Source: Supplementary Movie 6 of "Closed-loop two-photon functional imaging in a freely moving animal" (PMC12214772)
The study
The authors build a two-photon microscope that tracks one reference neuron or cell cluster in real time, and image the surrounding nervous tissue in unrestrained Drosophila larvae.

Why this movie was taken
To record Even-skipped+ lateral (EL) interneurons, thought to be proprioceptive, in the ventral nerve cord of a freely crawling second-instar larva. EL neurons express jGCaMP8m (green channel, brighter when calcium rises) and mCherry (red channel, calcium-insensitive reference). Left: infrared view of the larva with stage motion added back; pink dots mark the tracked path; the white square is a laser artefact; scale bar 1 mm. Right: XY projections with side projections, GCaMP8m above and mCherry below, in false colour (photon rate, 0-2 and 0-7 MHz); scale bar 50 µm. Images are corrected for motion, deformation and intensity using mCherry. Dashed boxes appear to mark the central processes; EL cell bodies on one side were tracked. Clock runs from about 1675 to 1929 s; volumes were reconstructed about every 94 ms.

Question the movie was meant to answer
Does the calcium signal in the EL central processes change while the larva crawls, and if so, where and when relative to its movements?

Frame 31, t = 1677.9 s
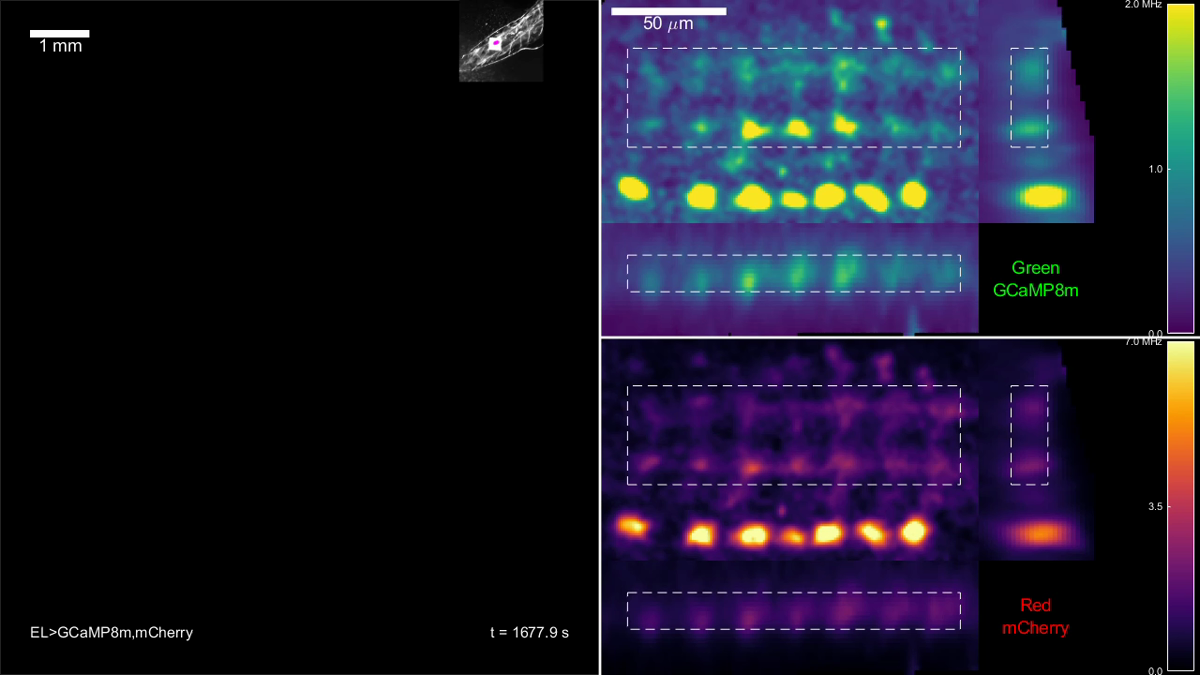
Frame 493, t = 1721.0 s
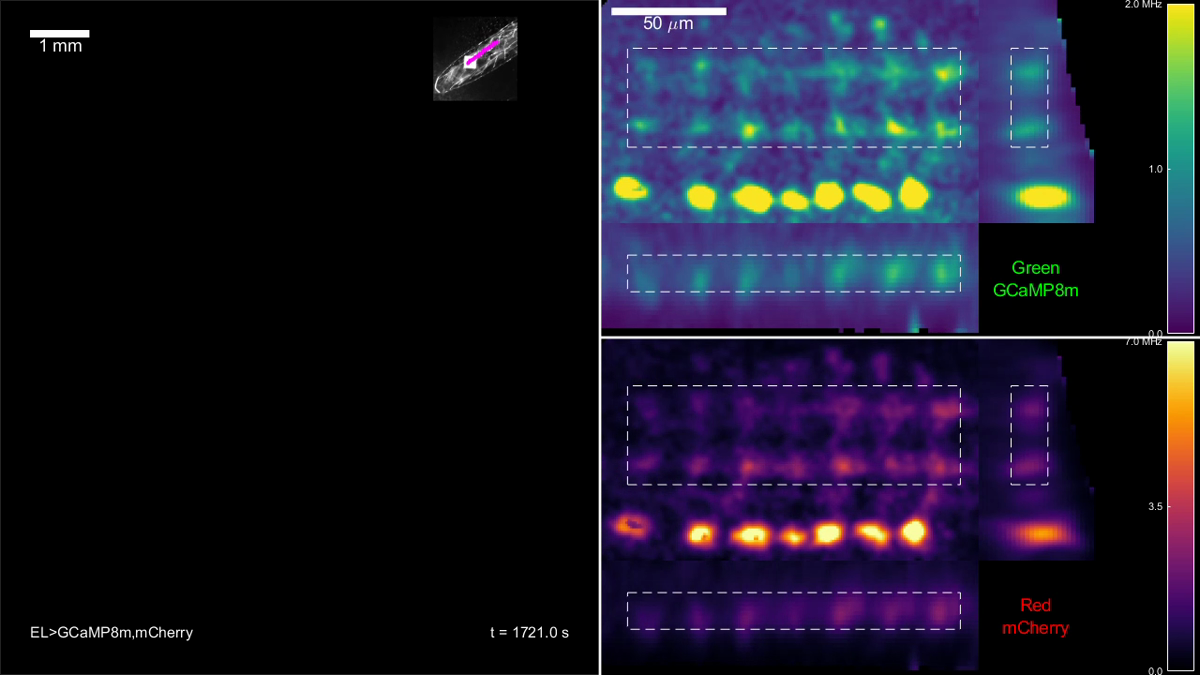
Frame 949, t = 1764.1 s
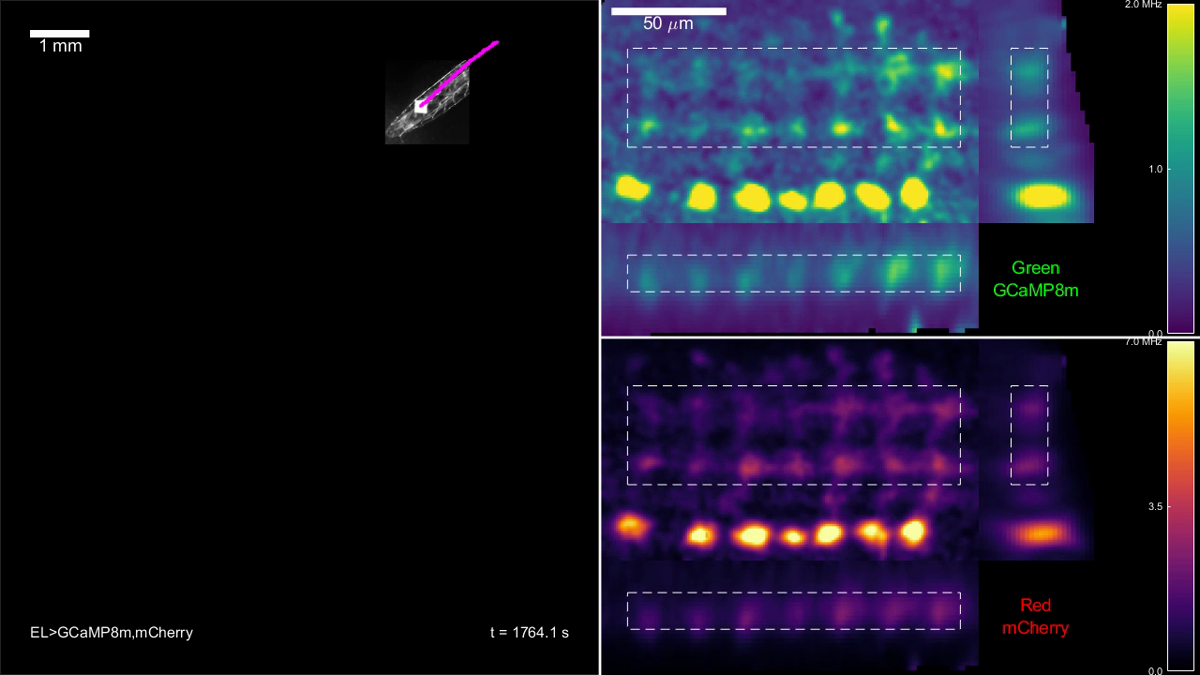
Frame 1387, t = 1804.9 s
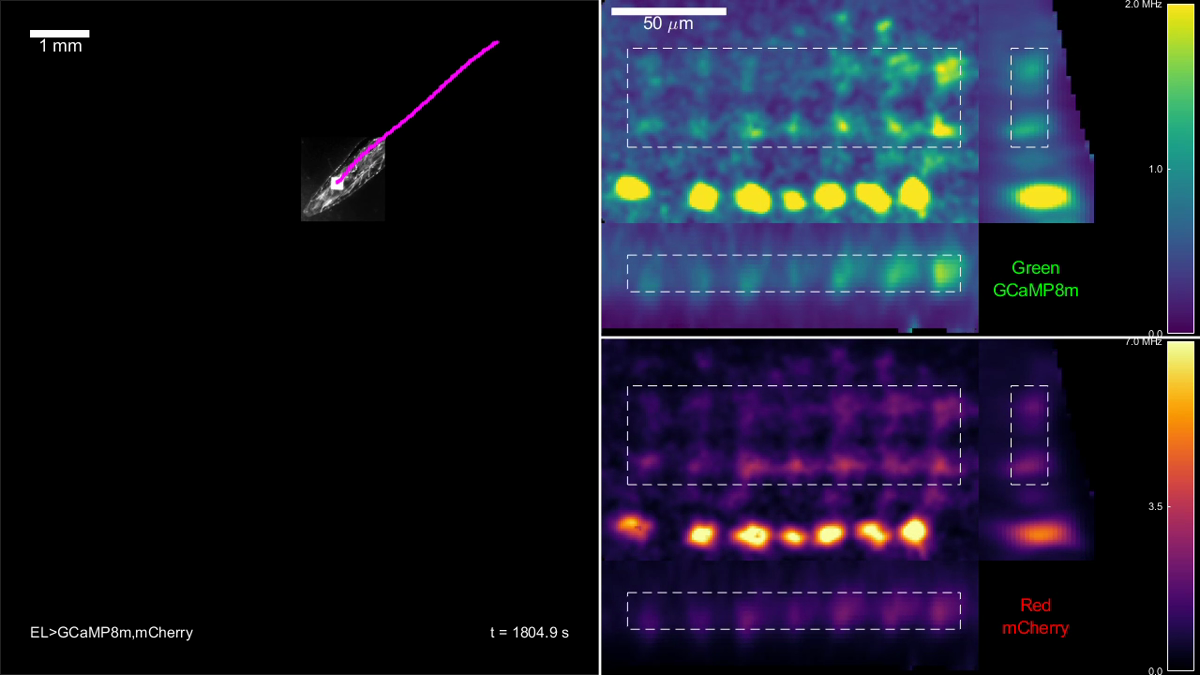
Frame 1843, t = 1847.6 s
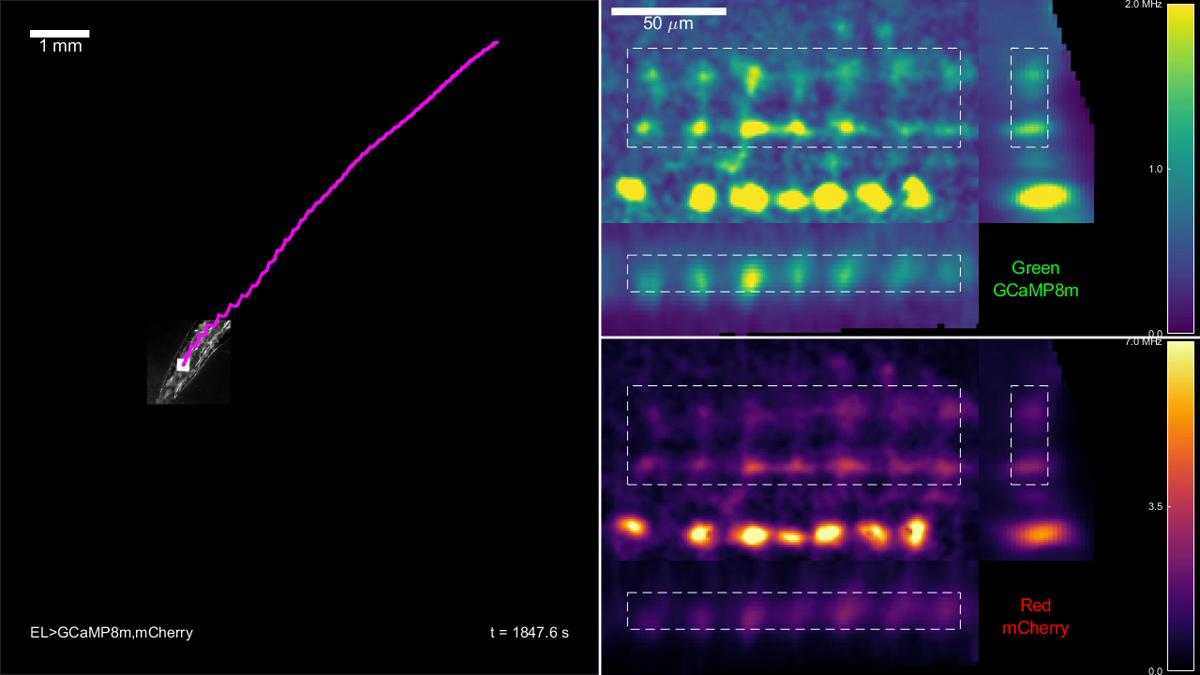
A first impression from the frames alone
Head withdrawal replaces the travelling EL wave with a near-simultaneous rise at both ends of the row. When the head rounds up and the cord slips back (about frames 72-78, 235, 493 and 1963), ELs do not run the usual posterior-to-anterior sequence. In the first two episodes segments 1-3 and 6-7 rise nearly together, by more than mCherry does. At 1858.8 s the far segments stay bright until a new wave starts. The next wave is delayed each time. EL calcium therefore depends on the type of movement and does not only follow the crawling rhythm. Possible causes are proprioceptive input from the retracting head together with the tail, a descending stop signal, or residual cord deformation. At 1721 s mCherry also rises in part, so the deformation explanation is still open.

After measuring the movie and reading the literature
Two head withdrawals coincide with aborted crawling waves
In one crawling fly larva, in two of five head withdrawals, position-sensing nerve cells toward the tail brightened without the signal sweeping forward as in a normal stride; whether this is all nerve activity or partly a distortion of the image was not settled.

The decisive controls could not be run: no movie shows an EL>GFP larva, the tail is out of view, only every fifth frame was available, and this is one animal. What follows rests on five events.

The larva crawls forward almost without a break, and in each stride EL calcium normally sweeps from posterior to anterior. The first reader proposed that head withdrawal replaces this sweep with a rise at both ends. I find five withdrawals, with a rounded head and 31-62 µm of backslip, at about 1682, 1697, 1721, 1859 and 1897 s. Two of the five show the claimed pattern.

At 1682 s segments 1-3 rise 26-53% in green/red ratio and segment 7 by 29-33%; at first every segment is up, half a second later segments 4-6 are near baseline. At 1697 s the pattern is about half as large. These moments give the four highest values of joint posterior and anterior activity among 543 samples, and random nearby times rarely match them (p=.002; events chosen by looking). At 1721 s only a weak posterior rise occurs, at 1859 s the posterior end is silent, and at 1897 s the withdrawal falls on a wave that does travel.

Intervals containing a withdrawal are longer than their neighbours in five of five cases, only modestly at 1897 s, where the previous interval was already long. Unusual synchrony is present only at 1682 s. What the two positive events share is failure to pass segment 3.

The anterior half is doubtful. Segment 7 was still raised from the previous slow wave, and red traces predict most of its size at two of three samples, but almost none of the posterior rise. In the GFP control 13 of 14 backslips stay within 8%; one gives a small two-ended pattern, and tail swings reach 26% elsewhere, as large as the 1697 s rise. Deformation is therefore a live rival.

The account I favour, at about 45%, is an aborted stride in these two events. Tail contraction and cause are inferred. Segment 1 rises before the head rounds in one sample of one event.

The paper describes only forward waves; Fig. 4b appears to plot the bumps unremarked. The Fig. S4 image was not opened; its caption describes stride averages. Posterior activity without a wave is known in isolated cords, whose authors did not see it in larvae. What is left as new is small: identified ELs, an intact animal, two events.

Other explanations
1. Residual deformation or rotation of the cord: 30% for the posterior part, about even odds for segment 7. For: at withdrawals red goes up at the ends and down in the middle; in the GFP control, 1 of 14 backslips (frame 1769) gives a small two-ended pattern (+.10, +.12 posterior, +.06 anterior), and GFP tail bins reach +.22 to +.26 elsewhere, as large as the 1697 s rise. Against: 13 of 14 GFP backslips stay within .08, and red does not predict segments 1-3. Different driver and coarser bins, so not excluded.
2. Ordinary stride wrap-around, segment 7 of one wave with segment 1 of the next (Fig. 4f peaks ~345° and ~75°): 10% for 1682/1697; the likeliest account of 1897 s, and of the lingering segment 7 at 1858.7 s.
3. Mechanosensory input to early-born ELs: 5%. An unseen jolt could cause both. Frame 71, with all segments up, is mildly for it; flat segments 4-5 at frame 76 are against.
4. Between-wave synchronous activity of the crawling circuit: 5%. Long intervals fit; but that activity belongs to every cycle.
5. A descending stop signal or other cause: 5%, untestable here.

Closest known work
PMC4637366 (opened, passages) is nearest: in the isolated larval CNS, synchronous posterior activity is not followed by a wave in 23±24% of cases (anterior 12±15%), and it says the larva did not show distal activation without waves. Same: posterior activity that fails to propagate. Left as new: identified ELs, freely crawling animal, coincident with head withdrawal, in 2 of 5 events.
PMC10409504 (opened, passages): synchronous A31c/A26f activity between waves sets the interwave time; posterior activity rises between fictive waves. Differs: other cells, every cycle, no withdrawal.
PMC9333992 (opened, passages): early-born ELs get chordotonal input and respond to vibration; late-born get proprioceptive input. Differs: no withdrawal during crawling in the passages read.
PMC11775277, PMC8856706: search openings only, not opened.

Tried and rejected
All backslips checked, not only the four listed: 1734, 1776.7 and 1790 s show backslip with at most slight rounding and no two-ended rise. Regression on red traces leaves the posterior rise but accounts for much of segment 7. "Each withdrawal replaces the wave" rejected: 3 of 5 do not fit. "Near-simultaneous" rejected at 1697 s. First tracking of Movies 1 and 4 failed (magenta track and labels) and was redone; Movie 1 tracking stayed rough and is not used. Lags below ~0.3 s are not resolved.

